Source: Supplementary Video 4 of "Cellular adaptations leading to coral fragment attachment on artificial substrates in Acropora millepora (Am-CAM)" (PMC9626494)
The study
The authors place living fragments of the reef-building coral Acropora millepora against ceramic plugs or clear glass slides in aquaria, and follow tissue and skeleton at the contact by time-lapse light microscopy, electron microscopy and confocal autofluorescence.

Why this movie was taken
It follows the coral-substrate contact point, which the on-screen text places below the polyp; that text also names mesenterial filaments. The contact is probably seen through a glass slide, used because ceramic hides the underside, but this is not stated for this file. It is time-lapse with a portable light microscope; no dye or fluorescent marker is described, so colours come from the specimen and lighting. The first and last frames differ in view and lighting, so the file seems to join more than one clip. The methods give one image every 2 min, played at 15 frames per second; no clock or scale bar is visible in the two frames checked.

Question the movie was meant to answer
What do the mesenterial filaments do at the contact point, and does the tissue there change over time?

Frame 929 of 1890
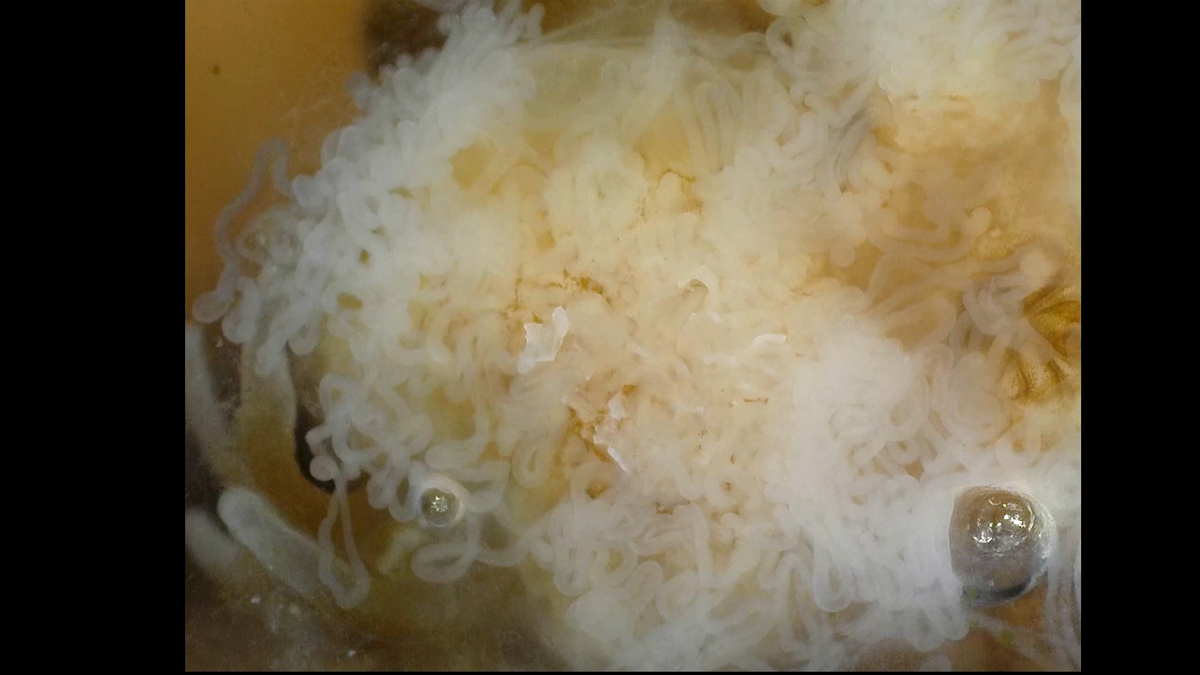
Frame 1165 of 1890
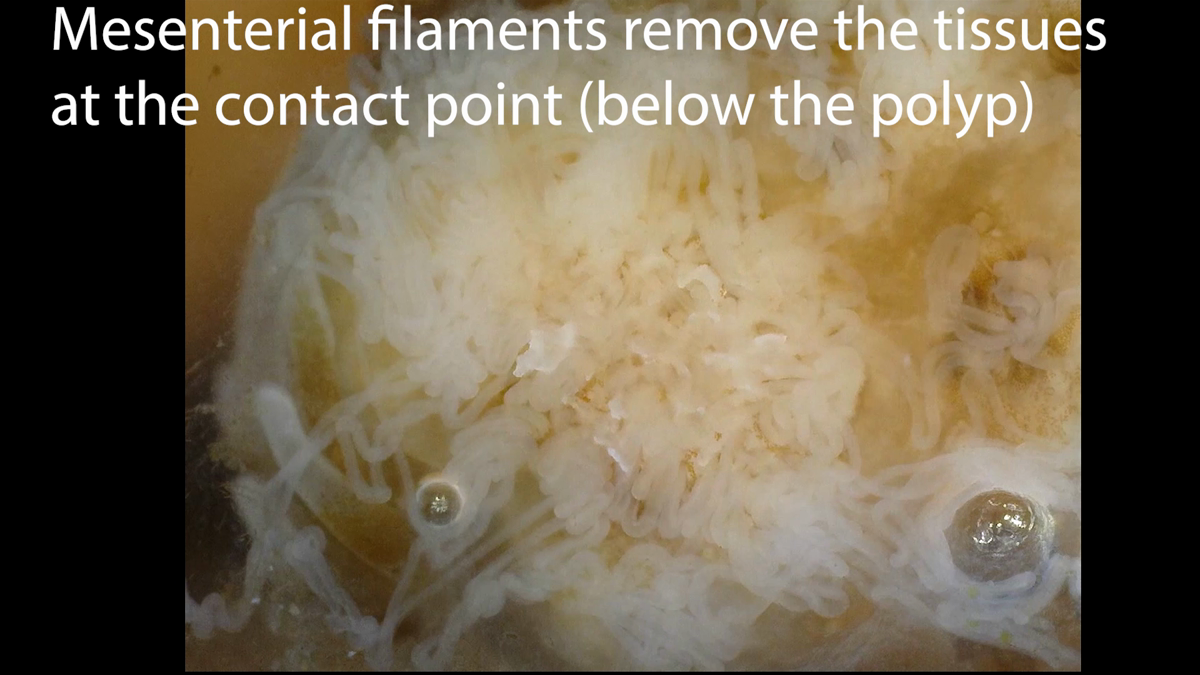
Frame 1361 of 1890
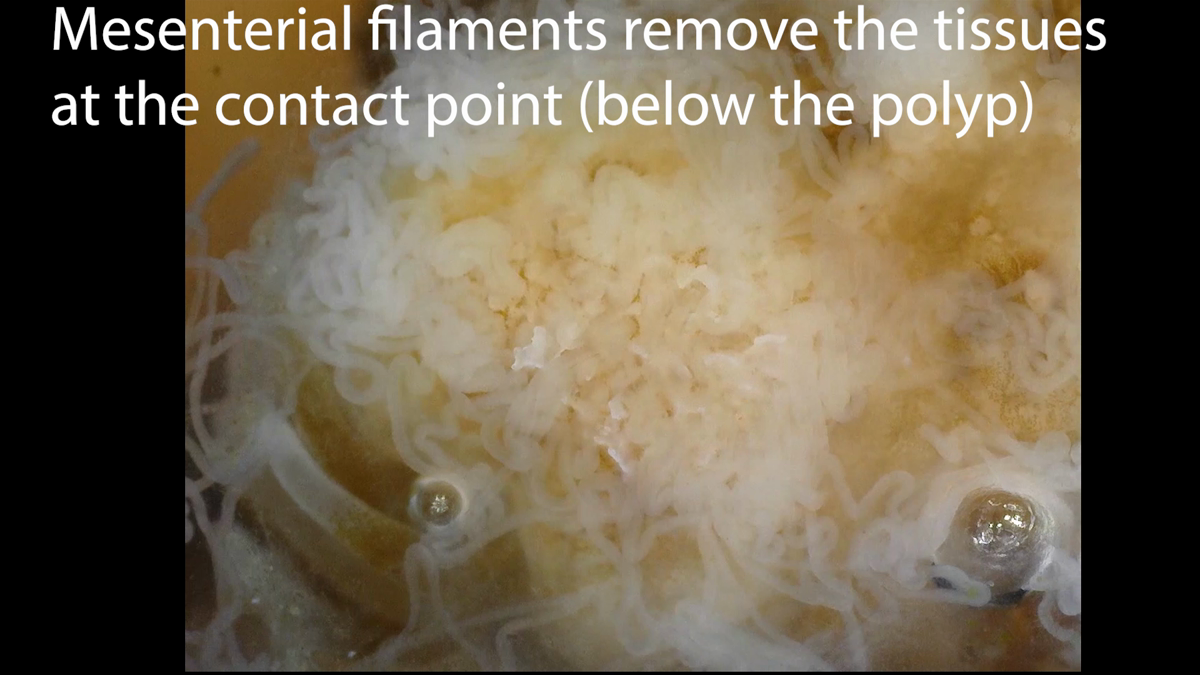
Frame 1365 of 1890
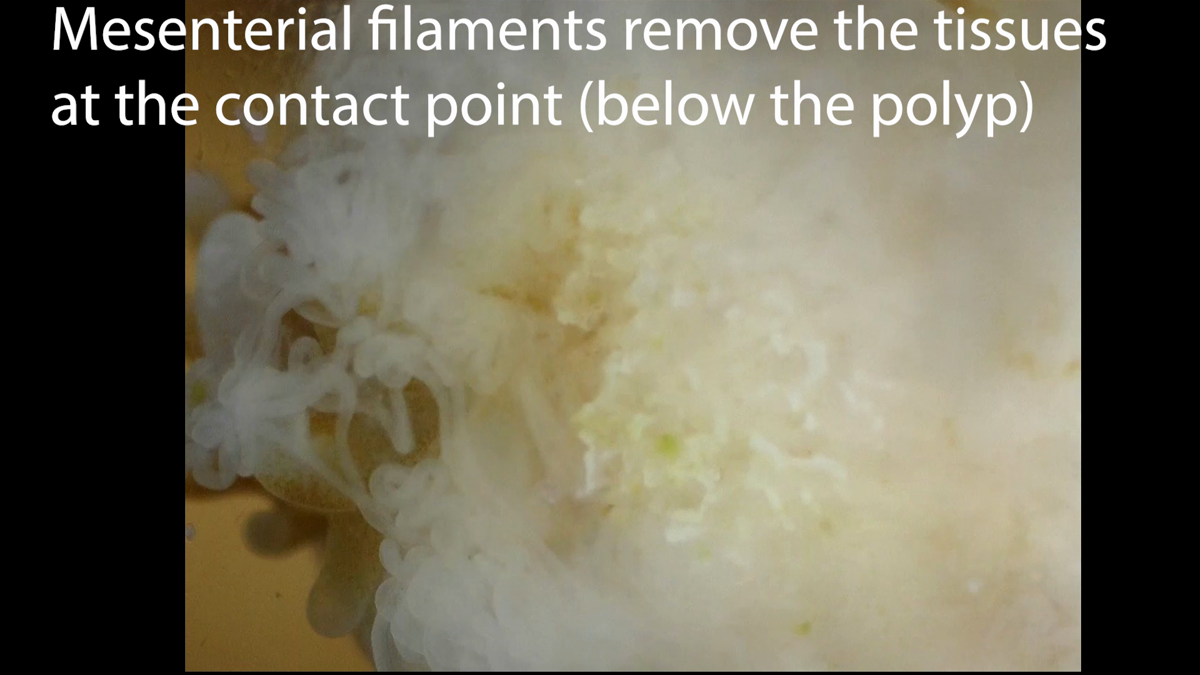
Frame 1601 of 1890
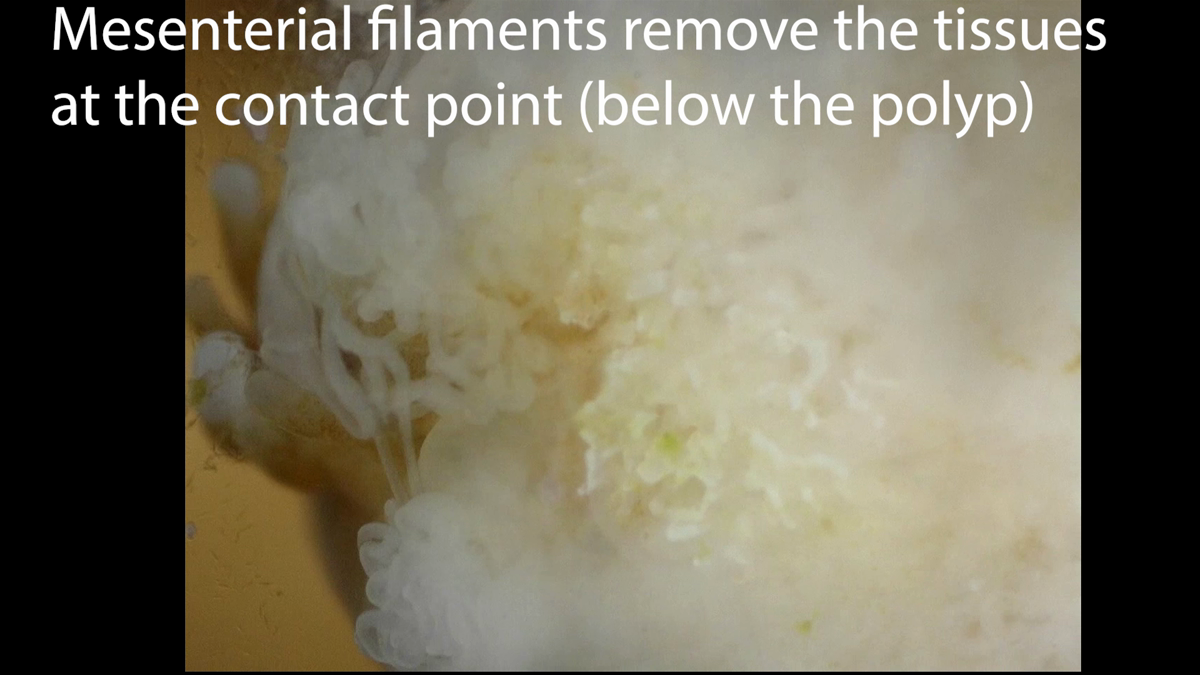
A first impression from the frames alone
Healthy rim tissue outlasts repeated contact with the coral's own filaments. Seen: cords cover the rim and polyp in several bouts, then draw off and uncover tissue that is still pigmented, smooth-edged and mobile. The contact beside it looks stripped or littered with brown remnants. Known: filaments carry stinging and enzyme-secreting cells and can digest foreign tissue. Inference: their attack on self may be gated by compression, damage, mucus or long dwell time, so the pressed patch is removed while its neighbour is spared. A cord passing over tissue at a small distance would look the same.

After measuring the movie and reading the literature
Coral's own digestive threads leave nearby tissue intact
A coral's digestive threads sweep repeatedly over neighbouring tentacles, rim and a polyp that stay coloured and moving (3 of 3 sites at 2 contacts), but none of the movie's 3 contact patches measurably loses tissue while filmed, so it cannot show that one is attacked and the other spared.

The key comparison is missing. The idea that filaments spare healthy neighbours but strip the pressed patch needs equal dwell time on both, proof of touch and a look at the epidermis. None can be had from this movie, and tissue loss under filaments was measured at 0 of 3 contacts: pale area in the first clip begins and ends at 27.8%, brown clefts in the second dip and return, and the third core is already white skeleton at its first frame. With no visible case of loss as a control, these nulls are weak.

What is real is the visiting and the survival. When an Acropora millepora fragment settles, it pushes digestive threads (mesenterial filaments) out through its body wall and masses them on the patch touching the glass. Loose loops also cover rim and tentacle, a polyp on the right of the second clip, and a polyp with tentacles on the left of the third. All 3 sites, at 2 contacts, stay pigmented and smooth in outline. One tentacle is crossed, knotted on and cleared within about 60 frames. A colour index swings without steady decline, but animal movement adds to it, the first clip-2 rim peak is the highest, the polyp box ends lower and partly covered, and clip-3 background is as yellow as tissue. Survival therefore rests on inspection. One of 4 other movies repeats it: in Video 1 filaments spread over polyps that remain coloured.

The simplest account, which is inferred, is dose and place. The contact holds a packed mass, the rim sees quickly moving loops. The paper confines autolysis to tissue enclosed after anchoring, and its schematic draws filaments outside the contact as well as inside, with new basal wall only inside. A gate set by compression or damage remains possible, as does absence of touch. Brown colour is a poor test of an intact surface, because symbionts lie in the gastrodermis, which the authors say is usually kept.

Figure 6a,b are stills of these clips and show the edge tissue unlabelled. The passages read do not discuss it. The 2025 follow-up describes autolysis at contacts of two more corals and says morphology alone cannot establish its mode. Anemone aggression against non-clonemates is a looser precedent. What remains is a modest unremarked detail of an expected pattern. The decisive test is equal-dwell placement of filaments on pressed, wounded and intact tissue, followed by epidermal histology.

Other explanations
1. Target state gates removal (pressed, wounded, enclosed tissue is vulnerable; intact tissue is not): about 0.2. For: Video 1; the paper ties deployment to wounded or compromised tissue. Against: state and dose go together; no matched comparison.
2. Self-recognition or general immunity of own tissue as the main cause: about 0.1. For: anemone aggression is directed at non-clonemates. Against: by the authors' account the same filaments remove own tissue; discharge not imaged.
3. No real contact, cords in another plane, as the main cause: about 0.1. For: view through glass without depth. Against: cords bend round and knot on one tentacle.
4. Hidden surface loss (epidermis gone, pigmented gastrodermis kept); cuts across all, no share. Symbionts are in the gastrodermis (Fig. 4a,d), which the paper says is usually kept, so brown colour does not prove an intact epidermis. Smooth outline and movement argue only against major loss.

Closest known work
Nearest: PMC9626494 (source, opened): same movie; restricts autolysis to enclosed contact tissue; does not remark on spared neighbours. What is left as new is only the explicit note that 3 visited neighbouring sites keep pigment and movement.
PMC12567118 (2025 follow-up, opened at relevant passages): Montipora mollis and Pocillopora verrucosa; tissue and polyps at the contact removed by autolysis, filaments active particularly in wounded or stressed regions; says morphology alone cannot confirm the mode of autolysis. No test of spared neighbours in the passages read.
PMC7250568 (opened): Nematostella nematocytes ignore non-prey signals; possible mechanism, not self tissue.
PMC4397815 (opened): anemone acrorhagi damage non-clonemates; not coral filaments.
PMC3493586, PMC3276163 (abstracts only): Hydractinia allorecognition.

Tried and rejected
Colour index as a pigment-loss assay: clip-3 background is as yellow as tissue, animals move through fixed boxes, cords hide what lies under them; it measures covering. Loss in the contact: no net loss in clip 1 pale area, clip 2 clefts or clip 3 core, no positive control. In clip 1 a right pale patch varied without trend (blue minus red -0.039, -0.103, -0.076, -0.034, -0.011, -0.034) and brown appears at its edge, so a local change there is not excluded. Display faults: cuts only at 929 and 1365, no frozen frames; drift not measured, bubbles and flakes keep their places by eye in clip 2. Dwell map against loss not attempted: neither touch nor tissue under cords is visible. Literature searches found nothing direct on filaments against self, open PMC abstracts only.

